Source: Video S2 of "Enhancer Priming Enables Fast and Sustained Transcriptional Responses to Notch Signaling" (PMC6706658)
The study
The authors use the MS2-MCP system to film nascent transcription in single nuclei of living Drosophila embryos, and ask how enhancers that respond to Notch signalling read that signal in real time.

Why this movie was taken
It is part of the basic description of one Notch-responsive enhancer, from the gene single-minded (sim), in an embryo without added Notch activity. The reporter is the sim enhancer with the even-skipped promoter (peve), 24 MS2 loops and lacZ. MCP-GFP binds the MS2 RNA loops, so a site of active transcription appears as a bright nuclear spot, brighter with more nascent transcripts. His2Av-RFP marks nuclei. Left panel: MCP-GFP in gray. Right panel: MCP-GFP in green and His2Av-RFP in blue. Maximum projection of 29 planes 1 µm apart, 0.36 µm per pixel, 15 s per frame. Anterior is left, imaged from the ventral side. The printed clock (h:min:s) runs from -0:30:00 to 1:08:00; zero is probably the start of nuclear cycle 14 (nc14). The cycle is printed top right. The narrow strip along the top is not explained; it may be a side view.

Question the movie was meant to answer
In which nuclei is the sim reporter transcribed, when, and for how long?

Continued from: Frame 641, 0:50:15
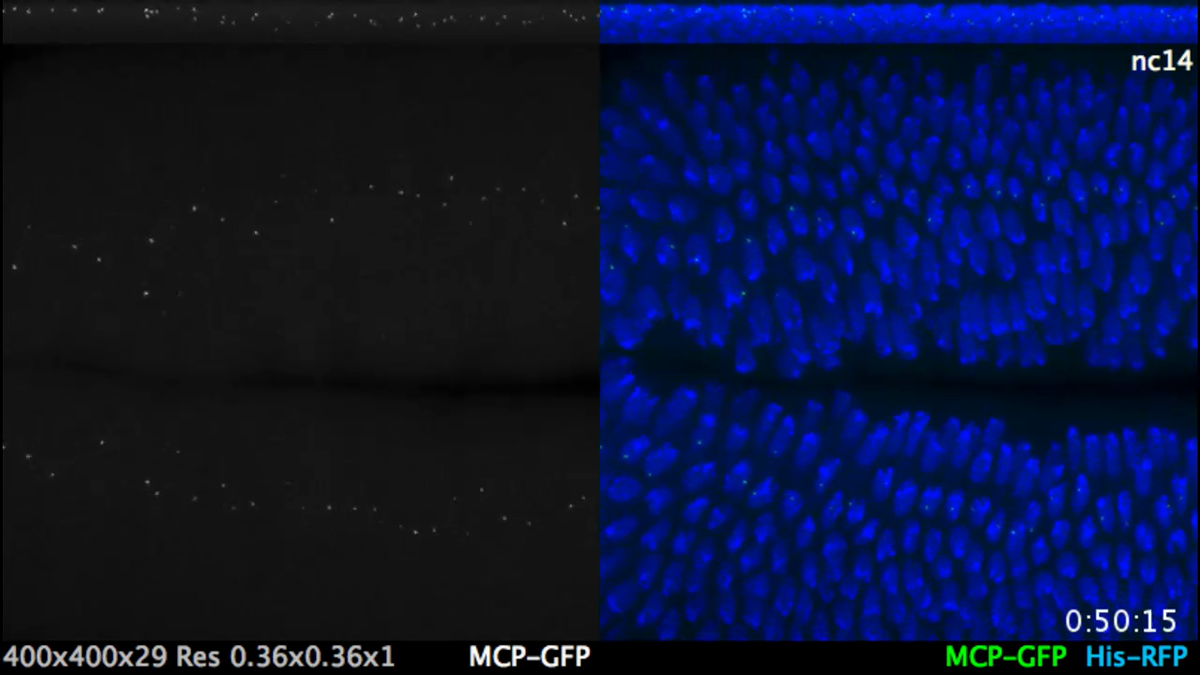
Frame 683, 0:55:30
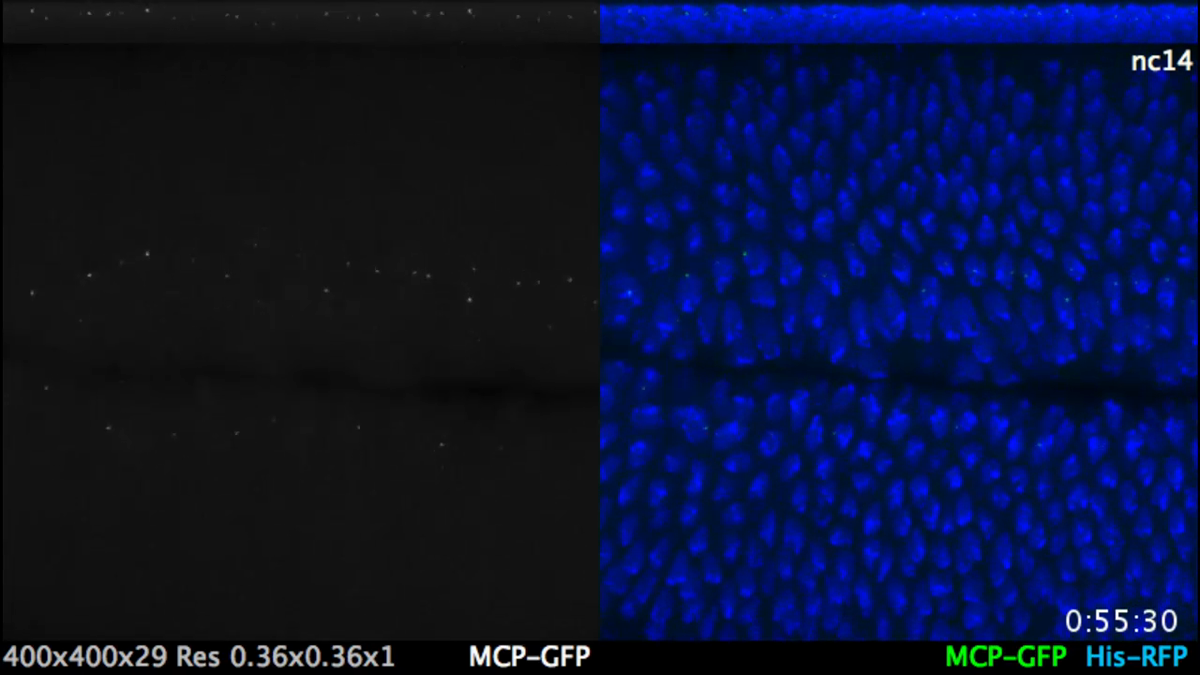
The mesoderm finishes most of its visible inward movement, and mesectoderm cells on one side begin losing reporter signal. The rows converge by roughly 35-40 µm. Closure is fastest over the first two minutes, then slows to about half that rate as the open cleft narrows to a thin seam. Both rows advance much further than the nuclear margins beside them, so nuclei probably roll over both lips, extending the one-sided picture in the last note. Nuclei on the flanks look rounder, consistent with relaxing tension or with being viewed more end-on as tissue reorients.

MCP-GFP remains in much of the row further from the cleft, but the nearer row thins from about 0:52 and falls from more than twenty spots to about six. Many nuclei there remain visible, the opposite row persists, and the spots that survive stay at about the same depth below the surface, so internalization, tilting or global bleaching is unlikely to explain most of the loss. Transcription is probably ending in many of these nuclei, perhaps as Delta-bearing neighbours change contact and Notch input declines.

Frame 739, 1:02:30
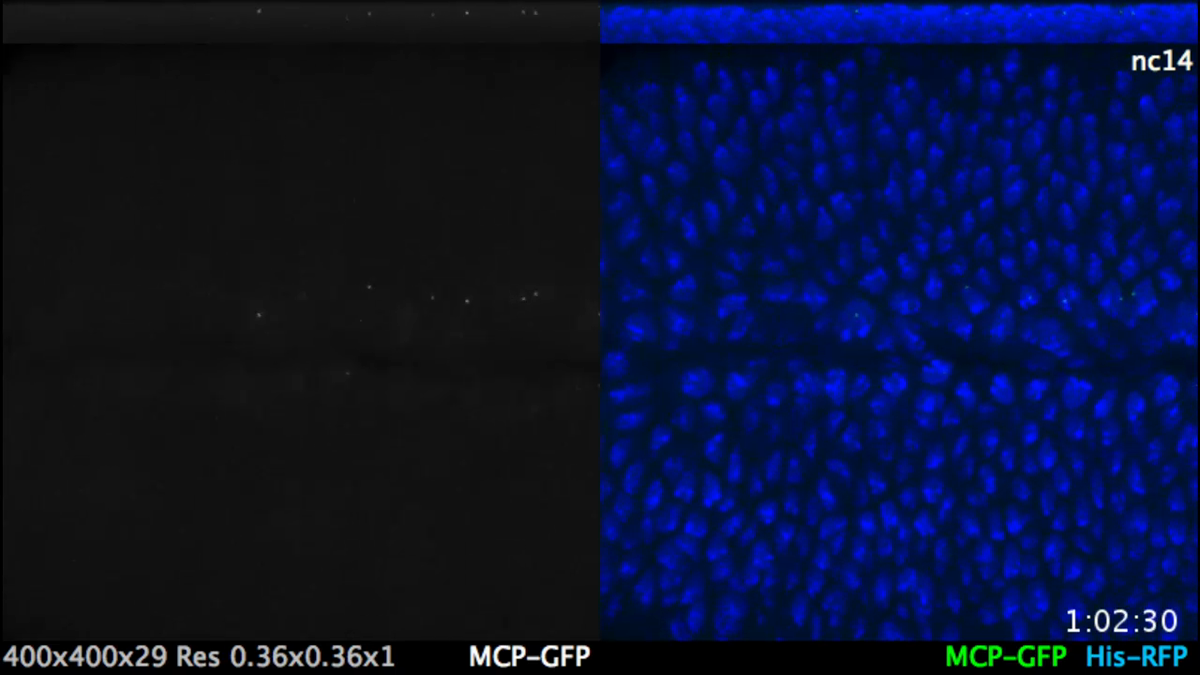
Mesectoderm cells now shut down the sim reporter one by one as the ventral furrow closes. The row further from the cleft drops from nearly 20 MCP-GFP spots to about six, thinning gradually and surviving mainly posteriorly, while the nearer row is reduced to one or two. Nuclei remain visible where spots vanish and show no mitotic condensation, so neither internalization nor division readily explains the loss, although bleaching may hide weak sites. Single sites can be followed: many in the longer-lasting row stay on for about 10-25 minutes and are detected in nearly every frame of that time, so each nucleus transcribes in one sustained episode rather than in widely separated bursts. Sites in the other row last at least 7-14 minutes, a lower limit because some were already active when they came into view.

Declining Notch activation is a plausible cause as mesoderm moves away, but loss of other activators would look similar.

The posterior cleft narrows and the seam shifts toward the longer-lasting row, roughly halving the gap between them. On the opposite lip, large, rounded nuclei line the seam, and a late spot lies beside it. This supports continued rolling inward of intervening nuclei, bringing mesectoderm toward the midline, where the two rows meet in other work [PMC2736940].

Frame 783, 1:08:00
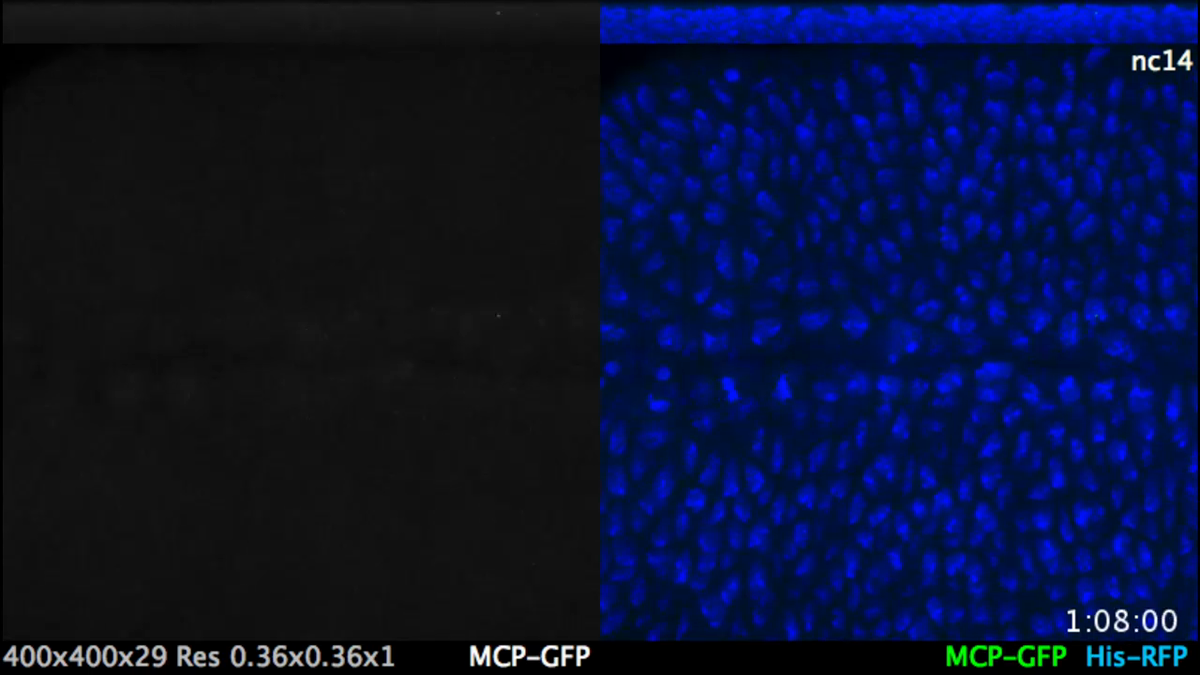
The mesectoderm completes its shutdown of the sim reporter, and the first cells along the seam enter mitosis. About seven MCP-GFP spots dwindle to one faint posterior spot, with most lost or barely detectable by 1:06:15. One near the posterior margin could have left the field, but others vanish where nuclei remain visible and uncondensed. Transcription is therefore probably ending because Notch or another activating input has declined. One site stayed on without a break from about 0:36 to 1:06, so the longest single episode lasts about 30 minutes.

At the anterior end of the seam, one nucleus condenses into a bright bar by about 1:05:15 and splits into two compact masses by 1:06:15. Two large nuclei on the lip of the row that faded earlier then condense and form metaphase-like plates by 1:07:15-1:08:00. Nuclei lining that lip have about twice the projected area of flank nuclei, and both lips carry a faint diffuse MCP-GFP excess, perhaps mature reporter RNA still binding coat protein. They are probably mesectoderm cells, which in other work meet at the midline and divide after gastrulation begins [PMC2736940]. Their row had lost nearly all spots several minutes before any condensation, so mitosis did not cause that shutdown.

The longer-lasting row moves about 4 µm closer to the seam. Nuclei also travel posteriorly, about 6-9 µm anteriorly in the field but 15-17 µm further posterior, while the flanks draw in. The tissue therefore stretches along the body axis as it narrows, as germband extension would do; drift alone would not.

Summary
The sim enhancer makes one main, transient burst of activity in the mesectoderm late in nc14. From -0:30:00 to about -0:03:15 the embryo runs three nearly synchronous divisions. In the middle of nc12 and again early in nc13, a dozen or so scattered MCP-GFP spots last one to four minutes and then vanish; many lie over nuclei and start together three to four minutes after anaphase, so they are probably rare, unpatterned transcription. Nc14 nuclei then re-form, tighten their packing and elongate, probably during cellularization, with almost no reporter activity for about 25 minutes and only isolated, mostly brief puncta until about 0:32. Interphase chromatin alone is therefore insufficient. Notch activation by mesodermal Delta is the probable missing input, but neither is imaged.

A brighter cluster appears anteriorly by 0:32:45, and spots join into a row between about 0:36:45 and 0:39:30. The embryo then rolls, bringing an opposite row into view from about 0:41. Nuclei between the rows stay nearly all silent, as Snail repression predicts. From 0:40:45 mesoderm nuclei sink, and furrowing draws the rows together, fastest between about 0:48 and 0:53. One row thins from about 0:52, the other gradually until about 1:06. One faint spot remains at 1:08:00, when a few nuclei along the seam are already in mitosis.

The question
The movie answers the question well for place and time, and partly for duration. Transcription occurs mainly in two narrow, gapped rows flanking the invaginating mesoderm, matching mesectoderm position; the frames from 0:43:45 to 0:48:15 show this best. It begins at about 0:32-0:33, in line with the 30-35 minutes into nc14 reported for another Notch-dependent mesectoderm enhancer [PMC8543148], and forms rows from about 0:37. Frames before 0:31 show no patterned activity, only the sparse spots of nc12, nc13 and late nc14.

Followed spot by spot, sites in the longer-lasting row stay on mostly for 10-25 minutes, up to 30, and are detected in nearly every frame, so each nucleus runs one sustained episode. Sites in the other row last at least 7-14 minutes; several were already active when they came into view. These times follow spots rather than segmented nuclei, and some tracks are cut by the field edge or faint signal. Cell identity is inferred from position, and dependence on Notch is not tested here.

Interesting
1. The two rows shut down at different times: the row nearer the cleft thins from about 0:52 while the other persists. Its surviving spots stay at about the same depth, so tilting out of view is an unlikely cause. Contact with Delta-bearing mesoderm may end earlier on that side (cause unsure). Track both rows in 3D, with membrane and Delta markers, in several embryos.

2. The reporter fires sparsely in nc12 and nc13 yet is nearly silent for the first 25 minutes of nc14 (fairly sure; other movies of the study also show a few spots in nc13). Early firing may reflect Dorsal, Twist or general activators before Snail and other repression build up (unsure). Film the reporter with its Su(H) sites mutated and in snail mutants: Notch-independent firing should survive the first, and nc14 silence may lift in the second.

3. Large nuclei line the seam by about 1:02:30, and from about 1:05 at least three nuclei there condense or divide, several minutes after nearly all spots in that row are lost. They are probably mesectoderm cells entering their nc14 division, so shutdown comes first (order fairly sure, identity moderately sure). Film longer with a lineage marker, and test whether shutdown still occurs in string mutants, which block this division; it should.

